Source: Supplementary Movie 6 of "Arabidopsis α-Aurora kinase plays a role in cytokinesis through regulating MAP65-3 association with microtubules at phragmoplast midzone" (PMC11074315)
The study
The authors work in Arabidopsis thaliana and ask whether α-Aurora kinase has a role in cytokinesis, when the phragmoplast (the microtubule apparatus that builds the new cell plate) is at work. They compare control plants with the aur1 aur2 double mutant, in which α-Aurora function is reduced but not absent.

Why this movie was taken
It is a photobleaching (FRAP) test of MAP65-3 turnover during cytokinesis in aur1 aur2; a matching movie shows the control (map65-3 mutant carrying the same fusion). The only signal, in greyscale, is MAP65-3-GFP driven by its own promoter; it marks MAP65-3 at the phragmoplast midzone. One region was bleached with a 488 nm laser. Single panel, confocal, one image every 10 s; the printed clock (min:s) runs from -00:10, before time zero, to 09:10. No scale bar is visible in the frames supplied. Tilted black corners in the last frame suggest the images were rotated for alignment.

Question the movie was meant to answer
After bleaching, does MAP65-3-GFP fluorescence return in the bleached region in this mutant, how much, and over what time?

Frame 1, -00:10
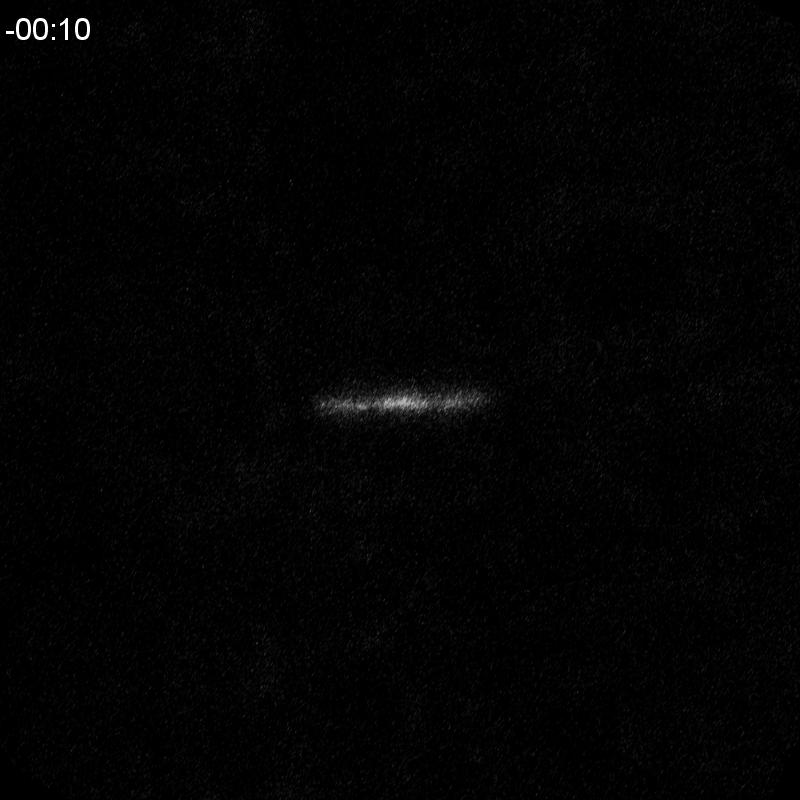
A dividing Arabidopsis cell is building its new wall with a phragmoplast: two opposing sets of microtubules whose plus ends meet at a midzone, where vesicles delivered along them fuse into the cell plate. From other work, MAP65-3 cross-links antiparallel microtubules where the two sets overlap, holding the halves together. As the plate matures, microtubules are lost from the centre and added at the rim, so the disc opens into a ring that expands toward the parental wall (PMC10355833). Cross-linkers must therefore be able to leave old overlaps and bind new ones. Phosphorylation, including by Aurora kinase, deactivates MAP65 proteins and loosens microtubule bundles (PMC9643714), so losing most α-Aurora activity could plausibly leave MAP65-3 bound for longer. Bleaching one region tests that exchange in aur1 aur2.

Ten seconds before time zero, MAP65-3-GFP is concentrated in one continuous, narrow band, the midzone seen edge-on, so reduced α-Aurora activity has not prevented its recruitment there. The band is strongest near its middle and shows no central gap. That would normally suggest a disc-stage phragmoplast, but in a companion movie of this mutant with labelled microtubules, MAP65-3 stays in the centre after the microtubules there have cleared, so MAP65-3 alone cannot date the stage. A faint haze flanks the band, either MAP65-3 further along the microtubules or out-of-focus midzone. The surrounding cytoplasm is barely above background, so any unbound pool appears dilute. This is the baseline for judging recovery.

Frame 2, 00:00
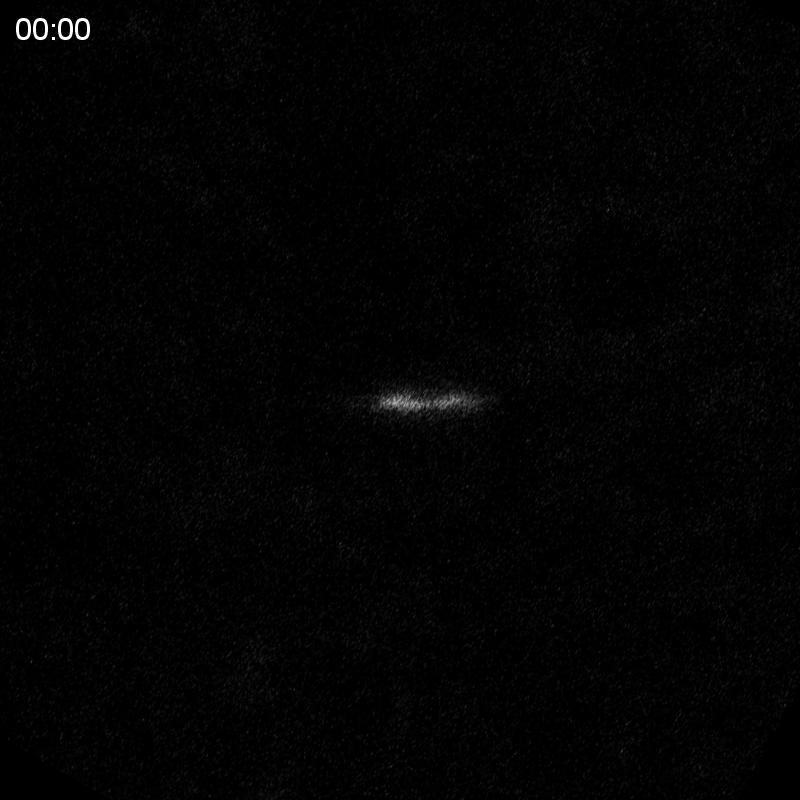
The laser has blinded MAP65-3-GFP at one end of the midzone: nearly two-fifths of the band has lost about 85% of its signal, leaving only a faint trace. The cross-linker itself is presumably still bound to its microtubule overlaps there, since bleaching destroys GFP fluorescence rather than removing protein, so this is not phragmoplast disassembly.

The far end keeps roughly its earlier brightness, but the middle, next to the dark zone, has also lost about a sixth of its signal, probably because stray bleaching light reached it. The border with the dark zone is still fairly abrupt. Labelled MAP65-3 has therefore not spread appreciably along the midzone in the seconds around the bleach, as expected for protein held on microtubules.

Fluorescence can now return if dark molecules unbind and bright ones replace them, from the dilute cytoplasmic pool or from neighbouring overlaps. Because the bleached region includes the phragmoplast's edge, MAP65-3 loading onto newly formed overlaps could also contribute, so any recovery there need not be pure exchange.

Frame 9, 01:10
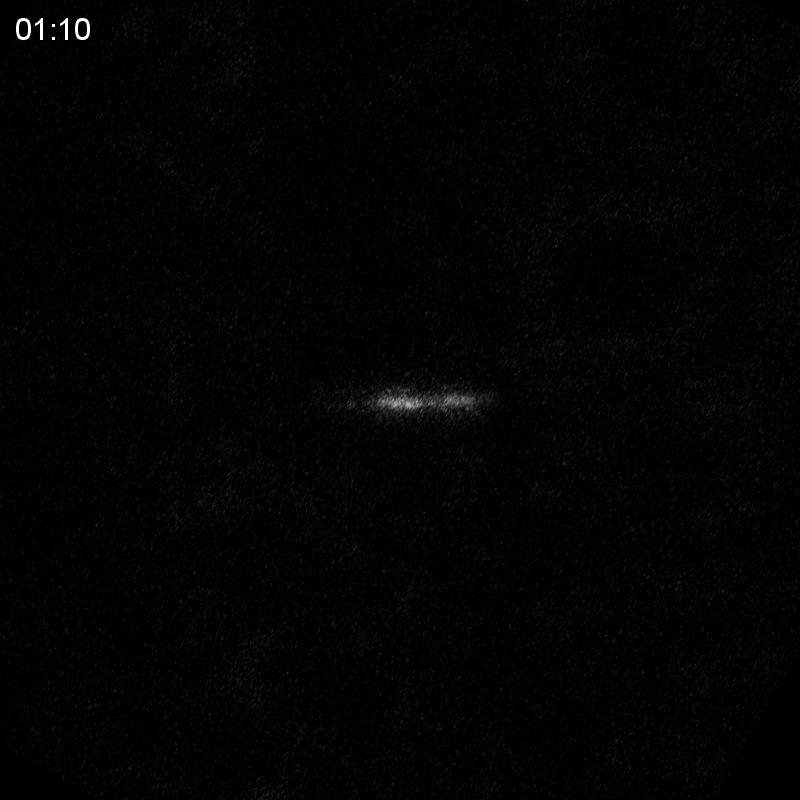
MAP65-3 is exchanging only slowly at the bleached end of this aur1 aur2 midzone. After 70 s, labelled protein has returned there as no more than a faint haze, about a tenth of what the bleach removed, slightly more extended toward the phragmoplast's edge than just after the bleach but far below the neighbouring midzone. In the matching control movie, one cell, about three times that share has returned by this time. Most cross-linkers here are therefore probably still the bleached ones, held on their overlaps. A scarce supply of bright unbound MAP65-3 could also limit the return, as could loss of binding sites at that end, which this marker alone cannot exclude.

The border with the bright midzone has barely shifted or softened, so bound MAP65-3 is not sliding sideways along the plate in any quantity. The slow return fits less phosphorylation leaving MAP65-3 on comparatively stable overlaps, but two single cells cannot establish that reduced Aurora activity is the cause. The unbleached midzone remains largely steady, with no clear expansion or central clearing yet.

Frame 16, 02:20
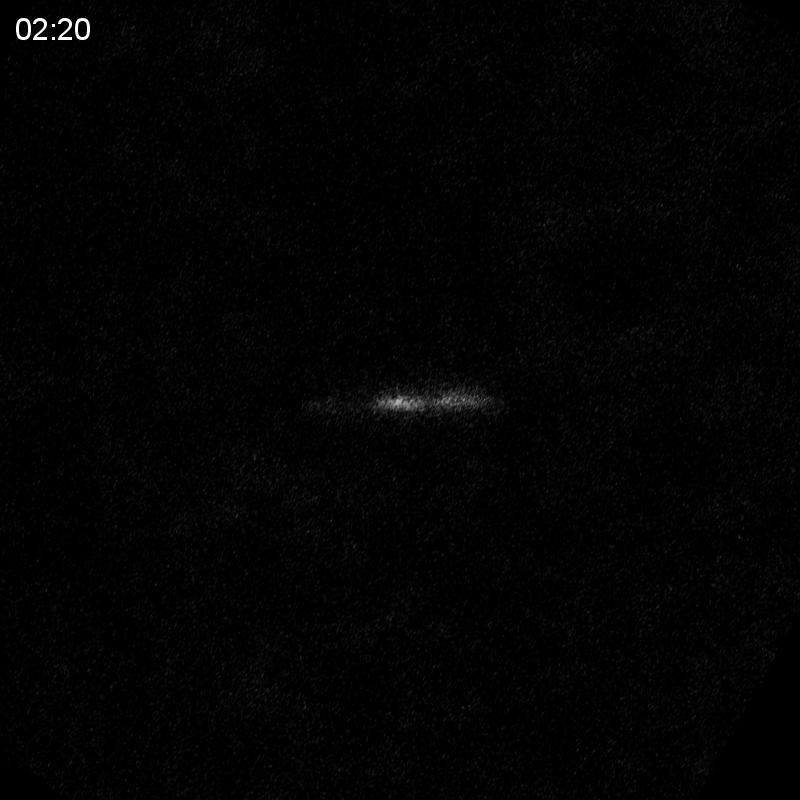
Labelled MAP65-3 is returning to the bleached end, but still only in small amounts. At 2 min 20 s about 13% of the lost signal is back, as a faint, now more continuous trace out to the phragmoplast's edge, far dimmer than the unbleached midzone. The outer half of the bleached zone has regained about a fifth of its loss, the inner half well under a tenth, while the bright border has stayed in place and fairly sharp. That pattern argues against MAP65-3 spreading along the plate from its bright neighbours. It fits binding from the cytoplasm better, probably including loading onto overlaps at the rim.

The unbleached end reaches slightly further out than at 1 min 10 s, by about 3% of the midzone length, consistent with slight expansion there. At the bleached end the trace only approaches the outline seen before the bleach, so its lengthening shows labelled protein returning rather than the phragmoplast growing. The persistent dip within the unbleached part lies off-centre, and MAP65-3 remains strongest in the middle of the whole band.

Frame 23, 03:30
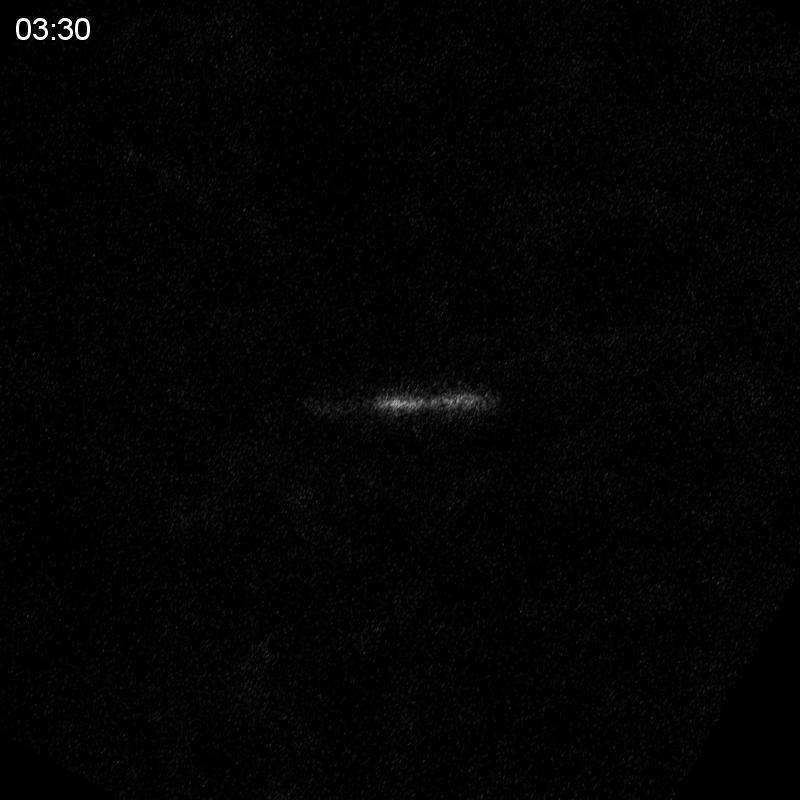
MAP65-3 turnover stays slow at the bleached end of this aur1 aur2 midzone, but it has not stopped. By 3 min 30 s the labelled cross-linker there has risen to nearly a fifth of what was lost, from about 13% at 2 min 20 s, and is still a faint trace far below the unbleached part. The outer portion has regained about twice as large a share of its loss as the stretch beside the bright border, and the border itself has not moved. This again favours sparse loading from the cytoplasm over spread from neighbouring overlaps, and most MAP65-3 in the bleached zone is probably still the original, dark population.

At the unbleached end, MAP65-3 is accumulating toward the rim: the outer part has brightened by about a fifth and its edge has moved out by another 3% or so of the midzone length. Loading onto overlaps at that rim would produce this, though a small focus change could contribute. The trace at the bleached end has now reached the outline seen before the bleach, without clearly passing it. The brightest patch, next to the bleach border, has hardly changed, so it stands out less mainly because the far end has gained.

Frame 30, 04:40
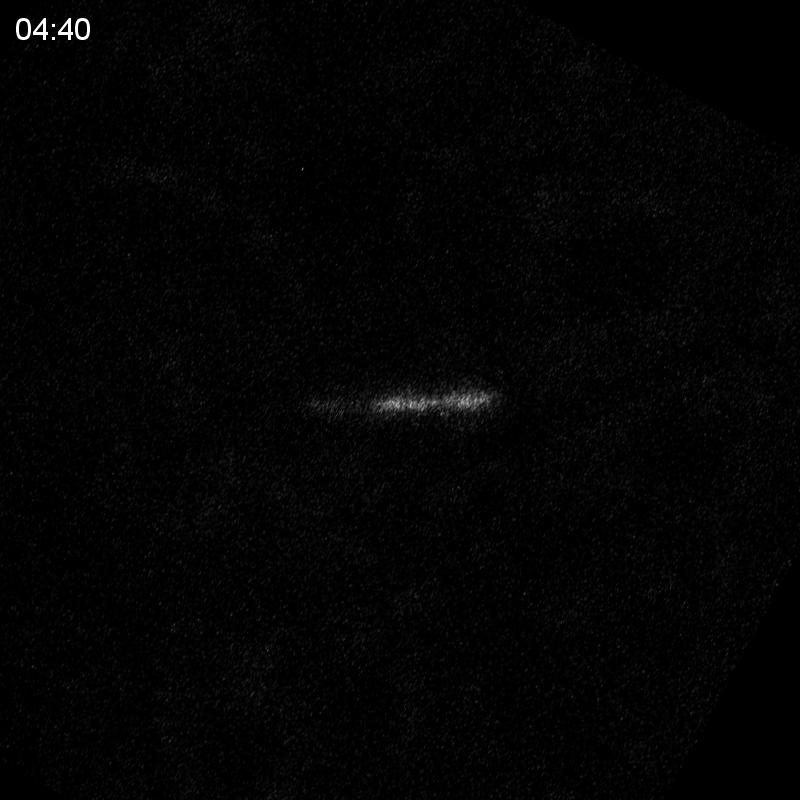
MAP65-3 at the bleached end of this aur1 aur2 midzone is still being replaced gradually. About a quarter of the lost signal is back 4 min 40 s after the bleach, against nearly a fifth at 3 min 30 s, and the border with unbleached MAP65-3 remains in place. The return is thus slow and steady rather than a quick mobile fraction followed by a plateau, which fits long-lived binding that is released a little at a time, unless a scarce bright unbound supply sets the pace. The outer part keeps its lead over the stretch beside the border.

The far, unbleached end is changing more. MAP65-3 there has gained about a quarter in this interval and now matches or slightly exceeds the patch near the middle of the whole band, which has kept its brightness; the dip between them has begun to fade. Loading at the rim with loss of overlaps further in would produce this, so it may be a step in ring formation. However, a slight focus change could contribute, neither end has clearly advanced, and no gap has opened in MAP65-3, which in this mutant can outlast the central microtubules.

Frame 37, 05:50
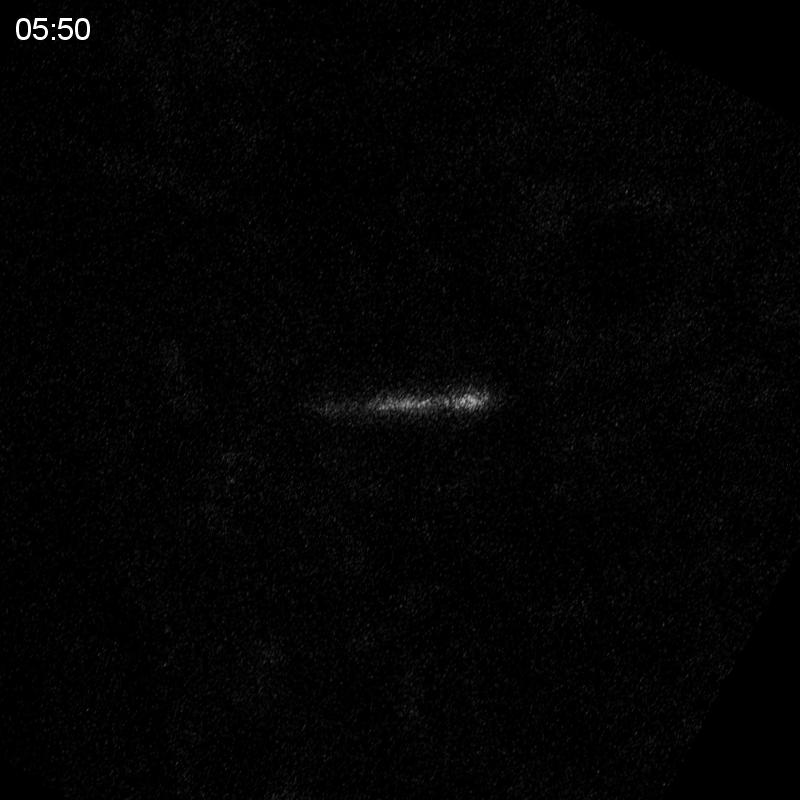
MAP65-3 is being redistributed within the unbleached midzone while it slowly returns at the bleached end. Since about 5 min the cross-linker at the far, unbleached end has stood out as a compact bright patch, while the stretch beside the bleach border and the dip next to the patch have dimmed. Retention or loading at the rim with loss further in would produce this, as in a phragmoplast becoming a ring. Labelled MAP65-3 remains continuous through the middle, but a companion movie of this mutant shows the same combination, rim enrichment with MAP65-3 left in the centre, after central microtubules have cleared. The stage therefore stays open. The far end has not moved outward.

At the bleached end about a third of the lost signal is back, up from about a quarter at 4 min 40 s, again most strongly in the outer part. Its border with the bright midzone looks softer, mainly because the bright side has faded, so this is weak evidence for sideways spread. A slow drift of the optical section could also soften the border and fill the dark side. With the reference region beside it dimming, a bleached-to-unbleached ratio may overstate exchange.

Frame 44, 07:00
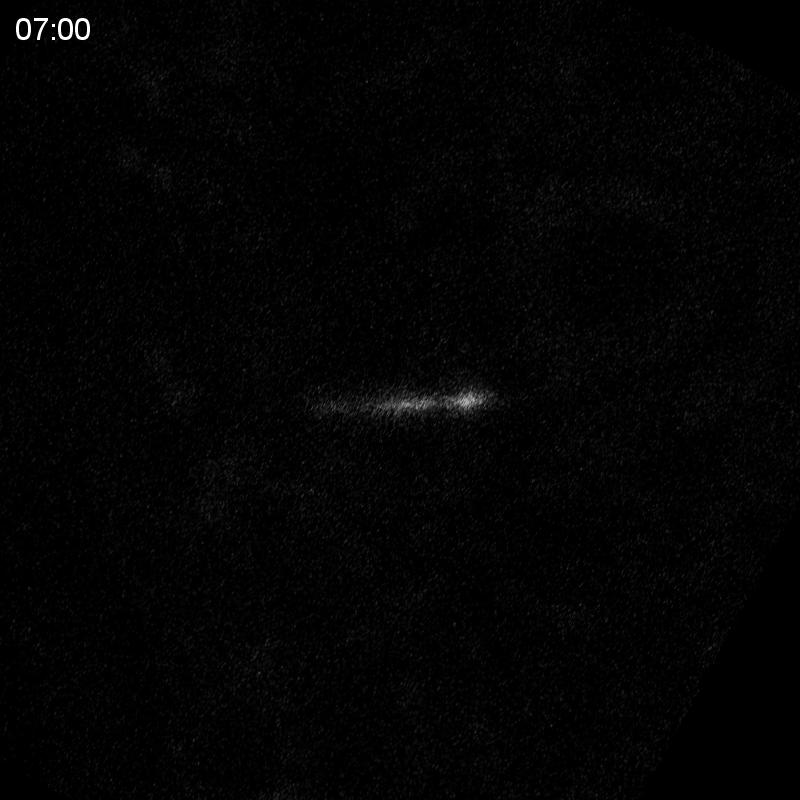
MAP65-3 return at the bleached end of this aur1 aur2 midzone has flattened. At 7 min little more than a third of the lost signal is back, only slightly more than at 5 min 50 s and close to frame-to-frame noise. The outer part has regained about half of its loss, the inner part less than a third. Slow recovery over about six minutes that then levels off well short of the original strengthens the case for a long-lived bound majority, although a scarce bright unbound pool would also produce it.

The far, unbleached end keeps its compact concentration of MAP65-3, so that enrichment is not a momentary fluctuation. It probably marks denser or better-retained overlaps near the rim, but it has not moved outward, so the midzone is not visibly expanding. The dip beside this patch lies nearer the far end, while the true middle of the band still holds a local maximum of MAP65-3, dimmer than in the first minutes. Uneven overlap density along a disc would explain this, and so would rim enrichment around MAP65-3 left behind in the centre; labelled microtubules would be needed to tell them apart.

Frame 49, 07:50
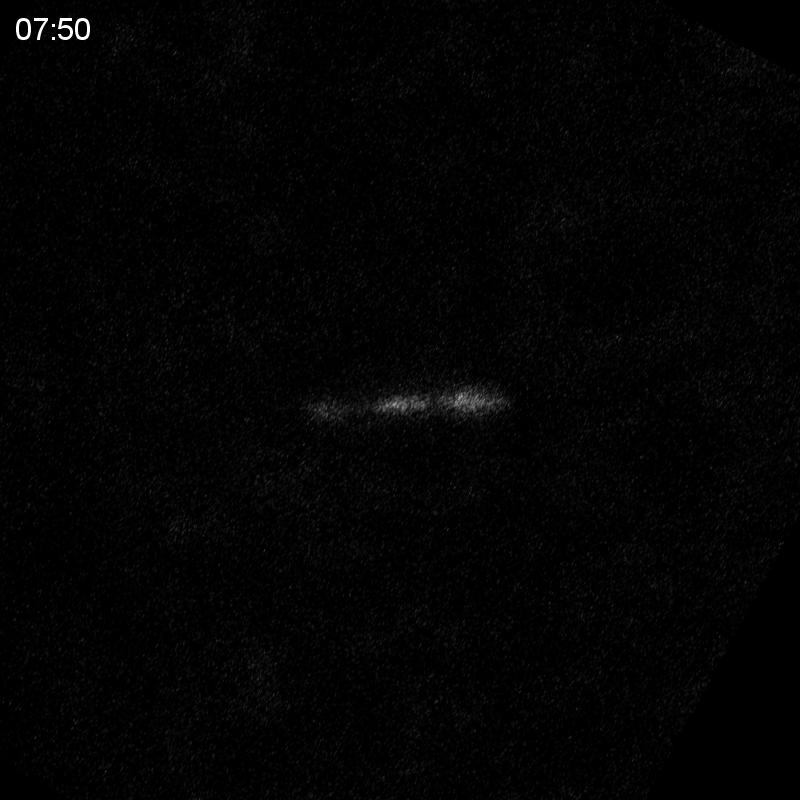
MAP65-3 at the bleached end of this aur1 aur2 midzone stays at little more than a third of its loss through 7 min 40 s, with the far-end concentration also nearly unchanged. Then, within 10 s, the whole pattern changes. The cross-linker now forms three patches: a dim one at the outer edge of the bleached zone, a brighter one in the middle, and a broader one at the far end, which reaches further outward. The inner part of the bleached zone is dark again, nearly as dark as just after the bleach.

Binding and expansion that were almost static for the last two minutes would hardly remodel both ends at once, and exchange cannot turn bright molecules dark again. A shift of the optical section to another level of the phragmoplast is more likely. The sharp border resembles that seen between about 4 and 5 min, so the section may have returned near that earlier level; if so, part of the later gain in the interior came from slow focus drift rather than turnover. Labelled MAP65-3 at the edge beyond a dark interior fits loading onto rim overlaps while older ones retain bleached protein, a pattern already present in weaker form. The middle patch shows MAP65-3 still in the centre.

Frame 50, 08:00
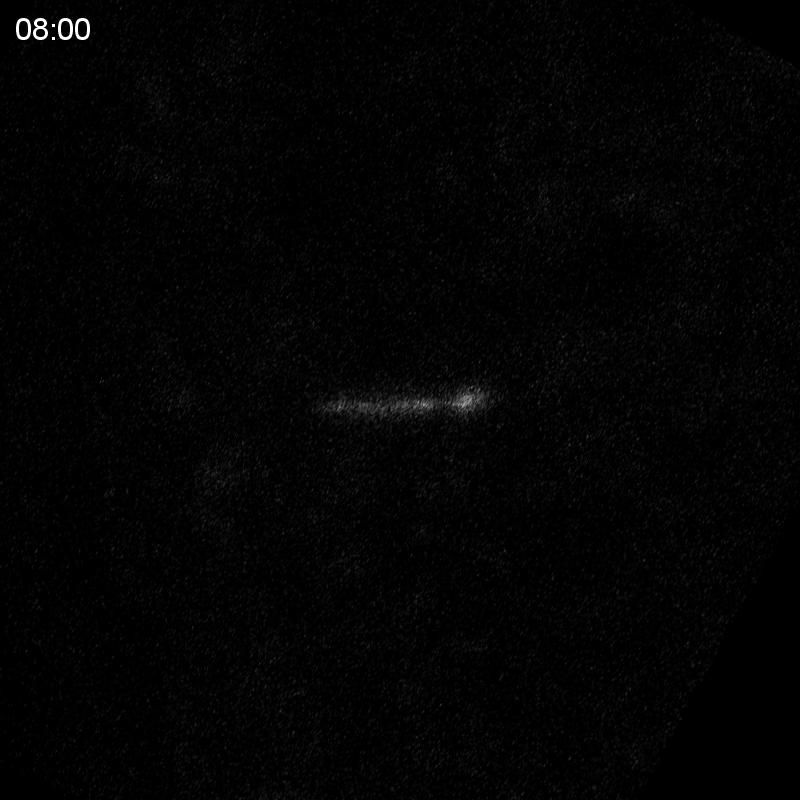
MAP65-3 cannot have rearranged this much by turnover alone in 10 s, so the new pattern most likely comes from a different level of the same midzone. The cross-linker now forms a shorter, nearly continuous band with a compact concentration at the far end, and the dark interior of the bleached zone has filled to about three-quarters of the brightness of the middle. Exchange that needed seven minutes to restore about a third of the lost signal would hardly do this, and sideways spread would not also draw in both outer ends of the band. A shorter chord through a disc- or ring-shaped phragmoplast would, and this level may have been less completely bleached. The middle has dimmed as well, which flatters the bleached side by comparison.

The far end's extra reach at 7 min 50 s did not persist, so it was not expansion. The outer edge of the bleached zone no longer stands above its interior at this level, but it did so through the preceding minutes, so rim loading remains possible. Since the bleached overlaps may no longer be in view, the steadier frames before 7 min 50 s remain the better evidence for slow turnover in aur1 aur2.

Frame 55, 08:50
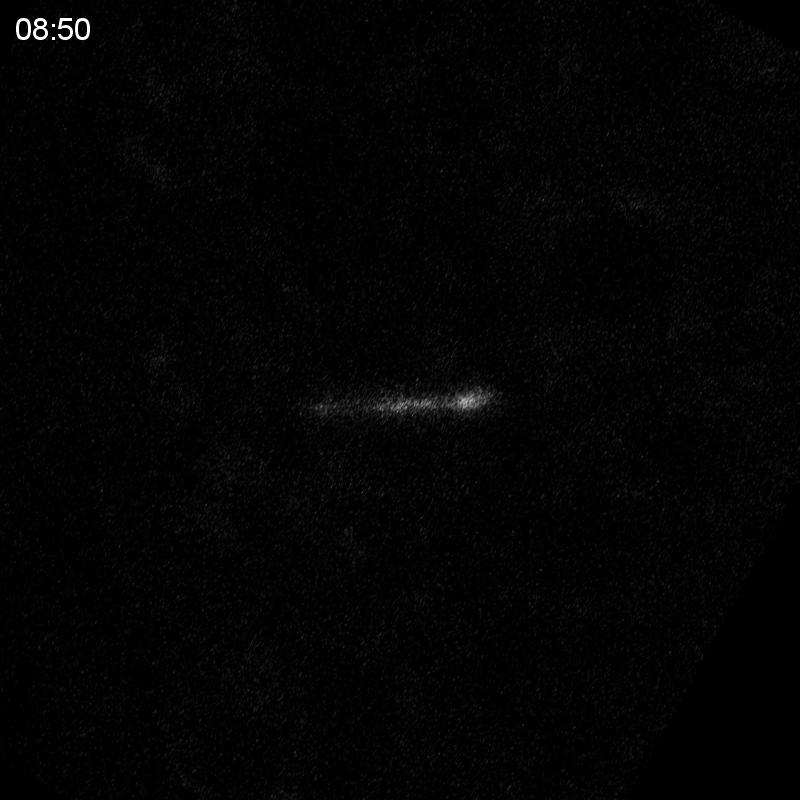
MAP65-3 at the bleached end of this aur1 aur2 midzone returns to the partly recovered state seen before the disturbance. From 8 min to 8 min 40 s the cross-linker keeps its short, nearly continuous band, with the bleached side almost constant. At 8 min 50 s the band lengthens slightly at both ends and the inner bleached stretch falls by more than a quarter, to about its level at 5 to 7 min, with brighter midzone beginning near the middle of the band.

Newly bound, bright MAP65-3 would be unlikely to leave that stretch within 10 s while both ends grew. A section returning toward the wider, bleached part of the disc or ring explains both changes, supporting the reading that the filling at 8 min was a change of level. The outer edge again stands slightly above the interior of the bleached zone. This rests on one frame, however, and does not establish expansion.

The far-end concentration persists throughout, so dense overlaps there probably span some depth of the phragmoplast. MAP65-3 also stays in the middle, though that alone does not show that central microtubules remain.

